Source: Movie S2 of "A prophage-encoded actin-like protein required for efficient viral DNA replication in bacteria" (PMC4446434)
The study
The authors characterise AlpC, an actin-like protein encoded by the CGP3 prophage in the genome of the bacterium Corynebacterium glutamicum, and test its biochemistry, its behaviour in cells and its role for the phage.

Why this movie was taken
It is part of the basic description of AlpC in living cells. AlpC fused to CFP (cyan) is overproduced from an IPTG-inducible plasmid; cells were grown in BHI, induced with 0.5 mM IPTG for 1 h and placed on an agarose layer. Widefield fluorescence, one panel, several cells. The paper gives 5 s intervals for 1 min for the S2 experiment, but this file has 18 frames, so the timing is uncertain. No clock or scale bar is visible in the frames supplied.

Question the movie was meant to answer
How is AlpC-CFP arranged inside the cells, and does that arrangement change or stay the same over the recording?

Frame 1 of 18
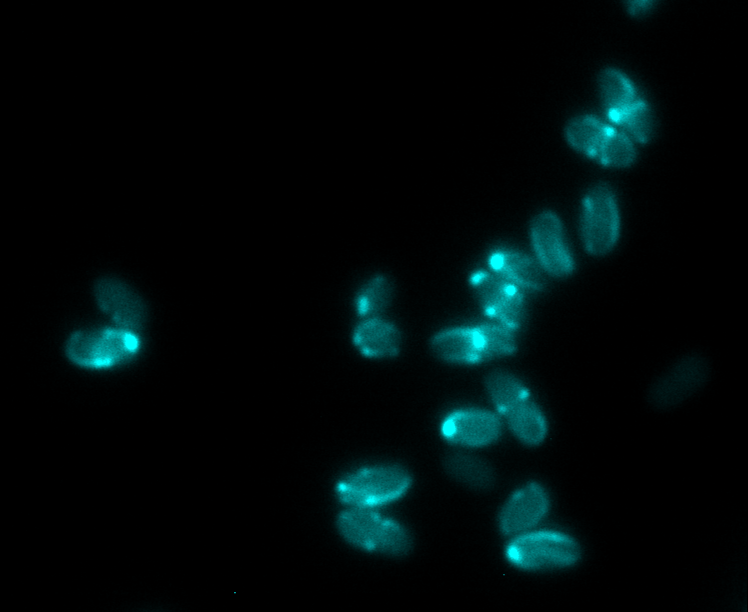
These are Corynebacterium glutamicum cells making extra AlpC-CFP, an actin-like protein encoded by the CGP3 prophage in their genome. Like other bacterial actins, AlpC binds ATP and assembles into filaments, and ATP hydrolysis normally lets such filaments turn over. In other work, AlpC acts with the DNA-binding adaptor AlpA, encoded beside it, and supports efficient replication of the excised phage DNA, probably by moving it within the cell. Here AlpC is induced from a plasmid, so the movie probes how the fusion protein organises itself and whether those assemblies are dynamic; it does not directly test phage DNA transport.

At the start, AlpC-CFP is already partly assembled. Many cells hold a compact, intense accumulation at or near one pole or where two cells meet, and several also have curved bands along the cell edge, consistent with filaments or bundles following the envelope. A hazy cytoplasmic signal between them probably includes unassembled protein and out-of-focus polymer. Some foci could instead be overproduction aggregates or bundles seen end-on. A few cells are nearly dark while neighbours are bright, so AlpC-CFP levels differ greatly between cells. Some cells lie in angled pairs, as expected after this species' snapping division. One frame cannot show turnover.

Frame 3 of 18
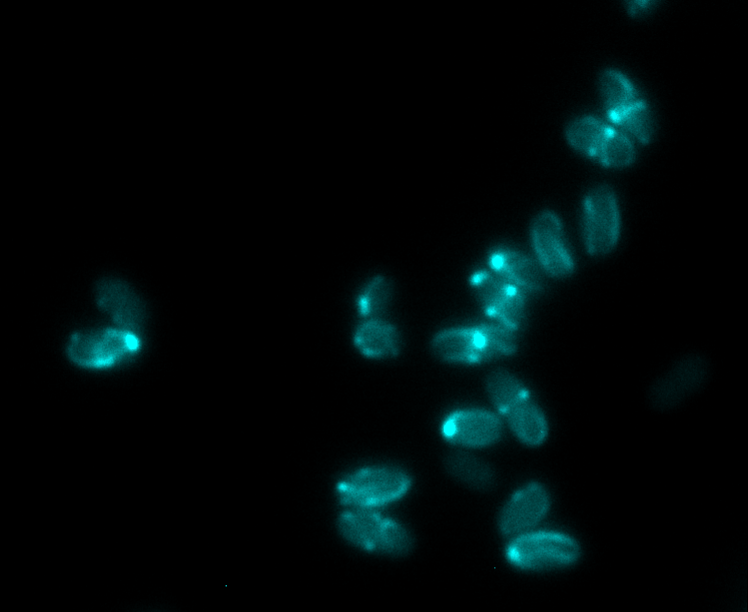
The large AlpC-CFP accumulations hold their places: the polar foci and those where cells meet stay put, so they are stable assemblies at this timescale, whether anchored bundles or overproduction aggregates. The thinner polymer looks different. In the small upper cell of the isolated pair, the focus now continues into a narrow strand along the cell edge. In the uppermost cluster, a band runs more distinctly from a focus across the neighbouring cell. Two accumulations have weakened without moving: the one on the long side of a lower-left cell and, more mildly, the polar focus of the bright bottom cell, where a curved strand along the cell is clearer. This suggests that some foci are the dense ends or crossings of filament bundles, rather than separate clumps.

AlpC could be lengthening or sliding along the envelope by subunit exchange, but strands sharpen in several cells at once while haze fades, which a change in focal plane would also produce. The faintest cells dim too, probably by bleaching or defocus. Filament growth is therefore not established.

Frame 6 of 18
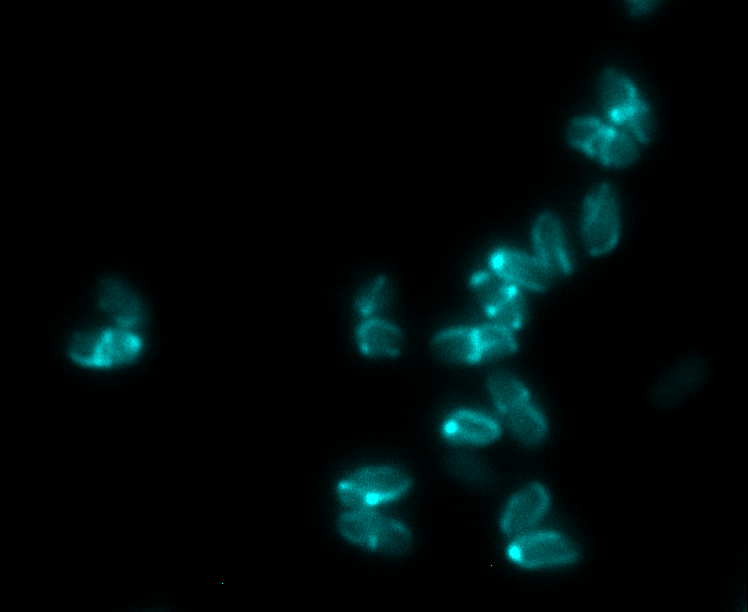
AlpC-CFP keeps nearly the same arrangement to frame 5, with the earlier trend continuing slowly, then looks different in almost every cell in a single step at the current frame. That step runs against the trend: the lower-left cell's long-side accumulation and the bottom cell's polar focus, which had been weakening, are both intense again, and strands that had been sharpening blur. Independent cells would hardly remodel their filaments in synchrony and in reverse, so a jump in focal plane is the likeliest cause; a gap in time is also possible. This weakens the reading of the earlier fading as turnover.

Read as depth, the polymer is three-dimensional. Where two cells meet, the focus gives way to a band across the junction, and the isolated pair's upper cell loses its focus but keeps a thin strand. The far-left bright cell's polar focus softens greatly while a band crossing the cell appears. One central cell keeps its polar focus, now joined to a loop along its envelope. Whether AlpC is dynamic remains unresolved.

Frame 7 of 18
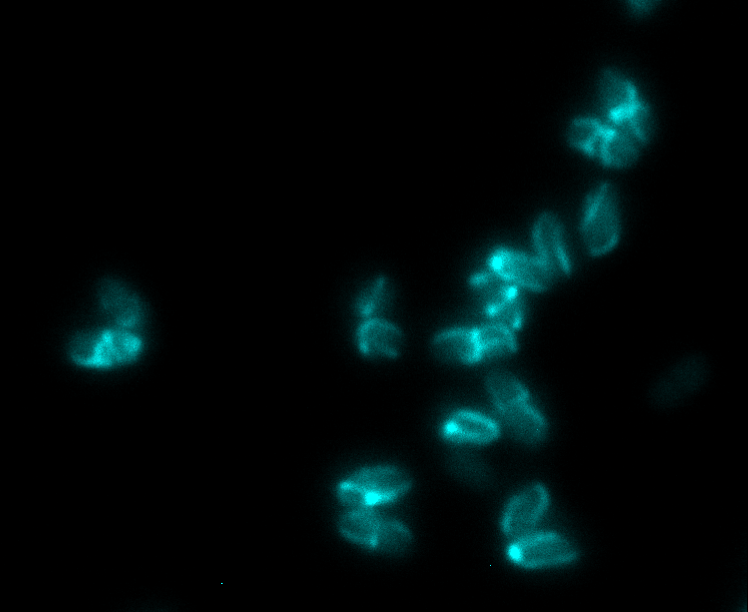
AlpC-CFP keeps its overall layout, but the thin bundles become easier to follow while several foci soften, a small change compared with the jump before it. In the central cluster, two foci that looked separate are now joined more clearly by a short strand. In the upper cell of the lower-left pair, a bridge is clearer between the polar focus and the long-side accumulation. Strands also stand out better in the two cells just below the uppermost cluster. The central cell's polar focus has faded somewhat, but its loop along the envelope persists.

These links support the idea that at least some foci are dense parts of a continuous filament network, though aggregates with filaments attached would look similar. AlpC subunits could be redistributing from foci into strands. However, the shift again appears in several separate cells together, so a small step in focal depth explains it more simply, and filament growth remains unproven.

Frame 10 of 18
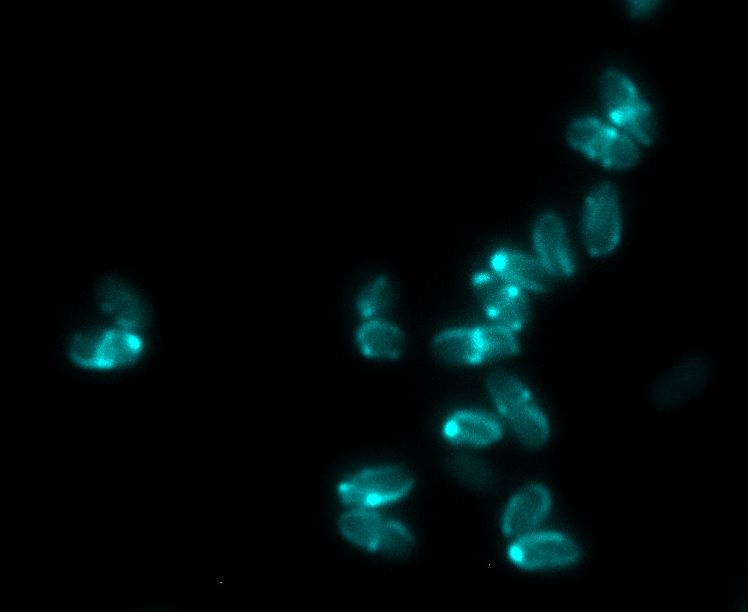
AlpC-CFP returns toward a compact-focus arrangement. The change starts slowly, takes its largest step between frames 8 and 9 and continues into the current frame, at the same pace in separate cells. Foci at a pole of the far-left bright cell and of the central looped cell intensify. Meanwhile, the oblique strand in the cell just below the uppermost cluster gives way to an edge outline, and the strand between two central foci fades. Such synchrony fits a shifting focal depth better than filaments disassembling into foci. The central cell's focus returning where it had faded also weakens my suggestion that subunits were moving from foci into strands.

Read as depth, strands near one cell surface leave focus while foci and side walls at another level come in. The rim around a dimmer interior in several cells suggests that much AlpC lies along the envelope, perhaps as bundles hugging it. In the upper cell of the lower-left pair, a band still runs from the long-side focus along the edge, supporting a focus-filament connection. Turnover remains untested.

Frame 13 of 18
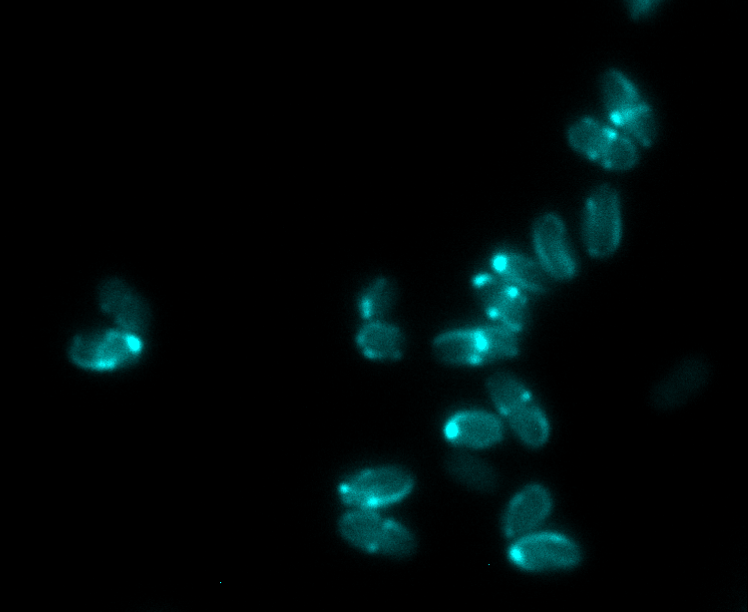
AlpC-CFP keeps its cell-by-cell layout while the part of the polymer in view goes on shifting gradually, a little with each frame and without a jump. In the end-to-end pair at the base of the central cluster, the transverse band at the junction resolves into a strong focus beside a smaller one. In the isolated pair's upper cell, the focus near its neighbour becomes a short double-lobed rod along the edge. Meanwhile, the long-side accumulation in the lower-left cell shrinks and the bright cell at the bottom loses some of its polar focus, yet the central looped cell's polar focus stays intense as its loop fades.

The polymer now looks almost as it did in the first frame, in every cell group. AlpC subunits could be condensing in some cells and leaving foci in others, but such simultaneous, opposite changes ending at the starting arrangement fit fixed assemblies lying at different depths, with the focus drifting past them. The band-to-focus change suggests a bundle wrapping the junction, with its densest part now in focus; an aggregate beside a filament remains possible.

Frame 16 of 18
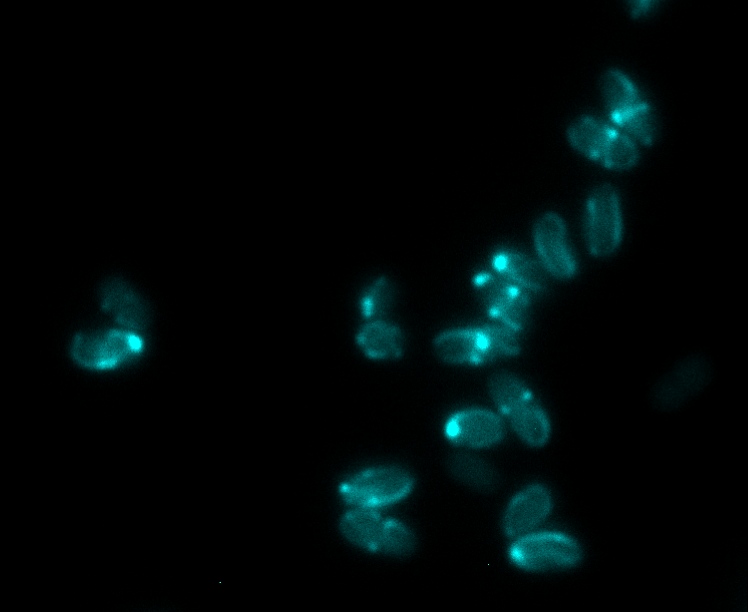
AlpC-CFP holds its main assemblies in place, with only small changes and no abrupt step. The polar focus of the central looped cell and the strong focus in the end-to-end pair stay put. Dense foci and thin polymer appear more closely linked elsewhere: in the isolated pair's upper cell, the edge rod now tapers into a strand, and in the uppermost cluster a straighter band extends from a slightly weaker focus. A short strand beside the lowest focus of the central cluster is also clearer. Foci with attached bundles fit this best, although filaments lying against aggregates would look the same.

The polar focus of the bottom bright cell and the long-side focus in the lower-left pair's upper cell fade to frame 15, then both recover slightly at the current frame. Bleaching cannot restore signal, and steady subunit loss would not pause in two cells together, so a small wobble in focal depth is the better reading. The same foci faded and the same strands sharpened over the first five frames, so the cells are showing the same assemblies a second time. Turnover remains unresolved.

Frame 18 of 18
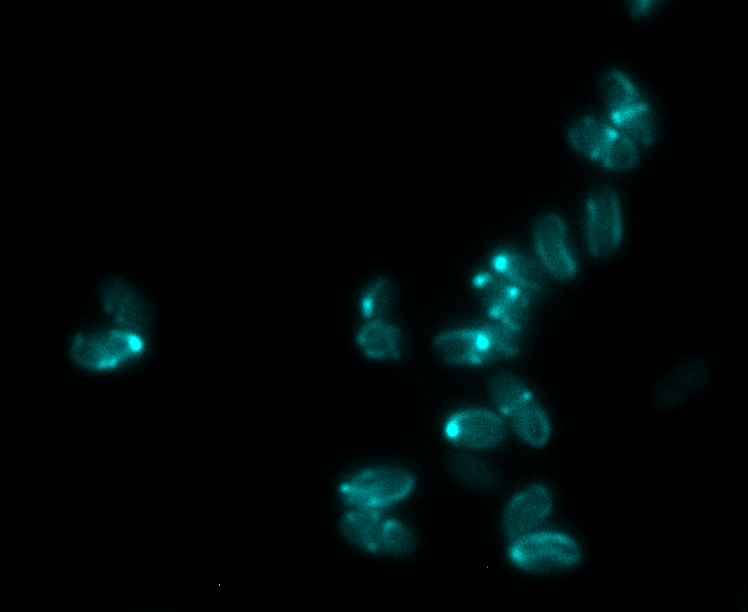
AlpC-CFP ends the recording with its dense assemblies mostly in place and more of its thin polymer in view. The strong foci of the central looped cell, the end-to-end pair and the far-left cell persist. Meanwhile, the bottom bright cell's polar focus softens further as a curved strand along its length sharpens, and the isolated pair's double-lobed rod becomes one focus tapering into a strand. The hooked strand in the lower cell of the lower-left pair is clearer, and the uppermost cluster's band is crisper.

Total signal has fallen by about 28% since the start, consistent with bleaching, but bleaching alone would not sharpen strands in the same cells. Subunits could be moving from foci into filaments, yet the same foci and strands, with the same hook and the same taper, were in view at frame 5. AlpC polymer that was continually growing or shrinking would be unlikely to return to that arrangement in every cell group, so slow focal drift across a persistent layout fits better.

Overall, the movie supports AlpC forming envelope-following bundles, often joined to or touching dense foci. Their layout lasts; filament growth, turnover and DNA transport are not shown, and exchange of subunits within unchanged bundles would be invisible here.

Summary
These *Corynebacterium glutamicum* cells overproduce AlpC-CFP, a prophage-encoded actin-like protein. In other work, AlpC forms nucleotide-dependent filaments, long and curved when overproduced but short and straight at native levels, and with the adaptor AlpA supports replication of the excised phage DNA (PMC5539076); AlpA and DNA are not visible here. There is no clock, so I give frame numbers.

At frame 1, AlpC-CFP is already assembled as dense foci, often polar or where cells meet, and as curved bands along the envelope. To frame 5, some foci soften while strands sharpen. At frame 6, the view jumps in nearly all cells at once, opposite to that trend: the end-to-end pair shows a transverse band instead of a focus, and the far-left cell's polar focus softens as a band appears across it. From frame 8 the view drifts back gradually, with a small wobble at frame 16. Frame 13 nearly reproduces frame 1, and frames 15 to 18 nearly reproduce frame 5. Total signal falls by about 28%, consistent with bleaching.

Separate cells follow this path together and return to the same arrangement, so shifting focal depth across persistent polymer fits much better than synchronised remodelling.

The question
AlpC-CFP forms dense foci and envelope-following strands, seen from complementary views in frames 6 and 18. The layout stays the same as far as this recording can show: matching views 12 or 13 frames apart (1 and 13, 5 and 18) show no clear growth, loss or displacement of a filament. Brief changes between those frames, or subunit exchange within unchanged bundles, could be missed. The study's title for its wild-type time lapse calls the filaments dynamic, and later work cites FRAP recovery of AlpC but no dynamic instability and probably no treadmilling (PMC5539076); a persistent layout is compatible with that. This file is most likely the wild-type time lapse: the study's Z-stack passes from haze through focus and back to haze, and its D301A recording shows mainly diffuse signal and foci, unlike the many strands here.

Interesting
1. Foci often join strands (isolated pair's upper cell, frame 18; upper cell of the lower-left pair, frames 6 and 10). Foci could be nucleation sites, bundle crossings, or overproduction aggregates touching filaments. Contact is fairly sure, its nature is not. Super-resolution imaging, FRAP and native-level expression would help.

2. Several bright cells carry one dominant focus at a single pole (central looped cell throughout; bottom cell, frames 1 and 6–13, weaker when out of focus). This could mean anchoring at one pole, or exclusion of aggregates by the nucleoid. The asymmetry is clear, the cause a guess. Co-imaging with the polar protein DivIVA and a DNA stain, plus tracking old and new poles, would test it.

3. The faintest cells (the isolated one at far right; the one below the central looped cell) show only diffuse signal, with no clear foci or strands at any focal depth sampled. AlpC may need a threshold concentration to assemble, but dim polymer could explain this; confidence is low. IPTG titration with calibrated single-cell Z-stacks would test it.

